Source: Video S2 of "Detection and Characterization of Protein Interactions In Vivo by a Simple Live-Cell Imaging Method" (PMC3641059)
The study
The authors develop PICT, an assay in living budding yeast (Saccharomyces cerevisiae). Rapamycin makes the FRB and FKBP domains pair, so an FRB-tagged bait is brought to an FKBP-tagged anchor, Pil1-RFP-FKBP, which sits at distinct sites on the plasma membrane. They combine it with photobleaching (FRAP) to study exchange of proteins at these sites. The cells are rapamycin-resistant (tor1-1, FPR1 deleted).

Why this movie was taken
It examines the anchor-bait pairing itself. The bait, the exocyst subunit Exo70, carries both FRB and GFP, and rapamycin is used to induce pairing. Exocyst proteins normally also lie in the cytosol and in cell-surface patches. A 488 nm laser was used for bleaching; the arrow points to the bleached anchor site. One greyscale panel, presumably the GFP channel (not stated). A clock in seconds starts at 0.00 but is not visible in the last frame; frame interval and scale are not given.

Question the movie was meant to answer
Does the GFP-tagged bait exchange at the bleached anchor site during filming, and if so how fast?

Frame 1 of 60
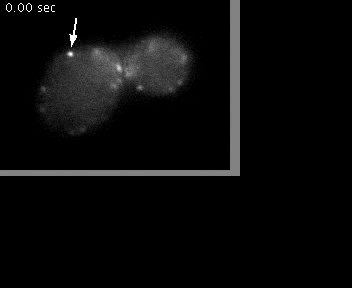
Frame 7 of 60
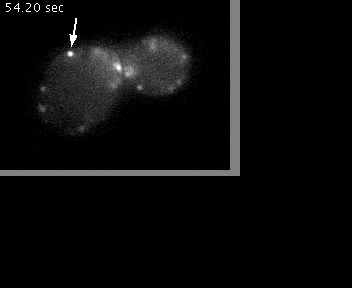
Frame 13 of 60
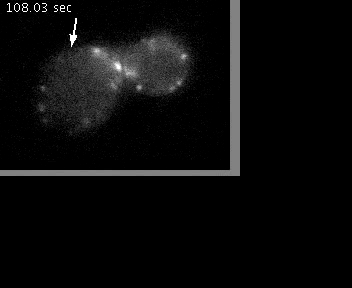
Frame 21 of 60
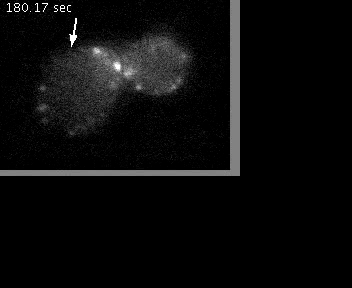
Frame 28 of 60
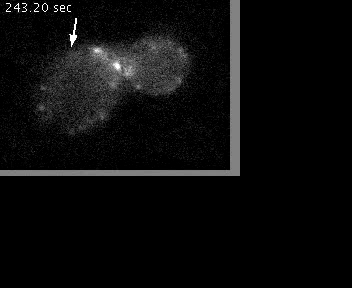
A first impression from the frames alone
The anchor seems to be loading Exo70 before the bleach, yet captures almost none afterwards. The notes record about a 1.3-fold rise in the arrowed site's contrast over the cytosol before the bleach. If that rise were fresh capture of fluorescent bait, similar capture should continue afterwards and add visible signal to the dark site. Only about 6% of the pre-bleach level is present in the first 90 s. So either the rise is not capture (fast-bleaching autofluorescence in the cell bodies, focus), the site filled up at about that moment, or the bleach damaged the anchor's ability to bind bait. The last possibility matters because it would mimic stable pairing. Damage and sudden saturation are guesses; the mismatch rests on measurements in the notes.

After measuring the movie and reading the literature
Apparent anchor loading is probably a brightness-correction effect
In the one bleached site filmed, the tethering spot seems to collect more tagged protein before the bleach mainly because each frame was brightened to offset fading; the rise had stopped before the bleach, so its darkness afterwards needs no special cause.

What would decide this cannot be run here: there are no unprocessed frames, no cells without GFP and no red-channel image after the bleach. One bleached site in one movie is available.

The first reader saw a Pil1 anchor that seemed to gather Exo70, then stopped when bleached, hinting at laser damage. As displayed, contrast over cytosol does rise 1.27-fold, and about 4% of the signal is present in the next 90 s. But the spot itself gains only 7-11% while the cytosol dims. The gain falls in the first 27 s; from frame 4 to the bleach the spot is flat or slightly falling. No displayed gain was interrupted.

Displayed brightness is not raw light. The authors corrected all movies for photobleaching, and image grain shows a pre-bleach gain of about 2.5-fold (2.1-2.9). Without it the site falls to 0.54 of its start, or 0.76 under the opposite noise assumption. In Video S1, where loading is visible, the same test gives 1.19 or 1.54. The control is imperfect: it rests on a mean over 77 maxima, of which 52 rise. The test cannot exclude a 10% gain.

All 11 tracked unbleached spots brighten, median 1.26. In Video S3, with little gain, 3 of 11 rise; in S4, with intermediate gain, 8 of 13. The order fits a correction effect, with only three movies. Neither bleached site rises beforehand, 0 of 2.

Several measurements go the other way. Gains differ among spots and the arrowed one is among the least, which a common factor does not explain. Cytosolic dimming could be bait leaving for out-of-focus anchors; that autofluorescence fades fast is untested. Straight extrapolation of the early rise predicts 278 units, or 347 without clipping, against 163 seen, though the latter range, 146-543, includes the observation. Afterwards the site drifts up to about 9%, above most spot-free cortex.

I put 0.7 on the correction effect, 0.23 on a finishing tail of real capture, and little on damage. Both leading readings end before the bleach, so neither leaves a paradox. S4's recovery, one site, argues against gross destruction but does not test FKBP-FRB rebinding.

The paper reports no measurable exchange and plots no Exo70-anchor curve in any of its figures. The hazard of ratio correction is known. What remains is a caution: pre-bleach trends in corrected movies should not be read as binding.

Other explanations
(1) Late tail of real capture that ended by about 27 s: 0.23. For: cytosol falls, 11 of 11 other spots rise, and S1 spots level off about 170-190 s after rapamycin. Against: PICT imaging began after 15 min in rapamycin (this movie's delay is not stated), and the site's noise-corrected light falls. A filled site also predicts no later gain.
(2) Steady capture stopped by the bleach: 0.04. For: clip-free extrapolation predicts 347 units in frames 11-20 against 163 observed; aperture extrapolation predicts 278 against 163 +/- 35. Against: the 95% range of the clip-free prediction, 146-543, includes the observed value, and frames 4-10 show no gain.
(3) Bleach damage to the anchor: 0.02, untested. S4's bleached spot recovers to 1818 units against about 1700 before (n = 1 site), which argues against gross destruction but does not test FKBP-FRB rebinding.
(4) Focus settling in frames 1-3: minor; width is stable.

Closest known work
Nearest: PMC7871415 (opened, passages): ratio correction multiplies each frame, and a small background error greatly changes the corrected curve. Same kind of mechanism; the authors' exact macro is unknown.
PMC3641059 (opened; source): same movie, reports no exchange and states the correction.
PMC3415426 (opened, passages): normalising FRAP data to overall cell signal can invalidate fitting.
PMC6271172 (opened, passages): autofluorescence and probe separable by bleach kinetics, but background assumed slow.
PMC10939353 (opened, passages): later PICT software with a Sla2 anchor; no FRAP test in those passages.
PMC4169462, PMC8062263 (search openings only): photoswitching and light inactivation.
Left as new: only that this movie shows such a correction-linked rise; no new biology.

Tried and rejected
Within-frame photon-transfer slopes were too noisy (0.09 to 1.3); the through-origin ratio was used, with its square root as the opposite bound. A check statistics used wrong coordinates and were discarded. Null cortex positions at 264 and 272 degrees lie on the drawn arrow and were ignored. In S1, 52 of 77 detected maxima rise and the median single-spot ratio is 1.01, since many maxima are cell texture or late spots; only the mean curve was used, which weakens this control. My earlier statement that clipping matters little is narrowed: clip-free fitting raises the extrapolated gain from 278 to 347.

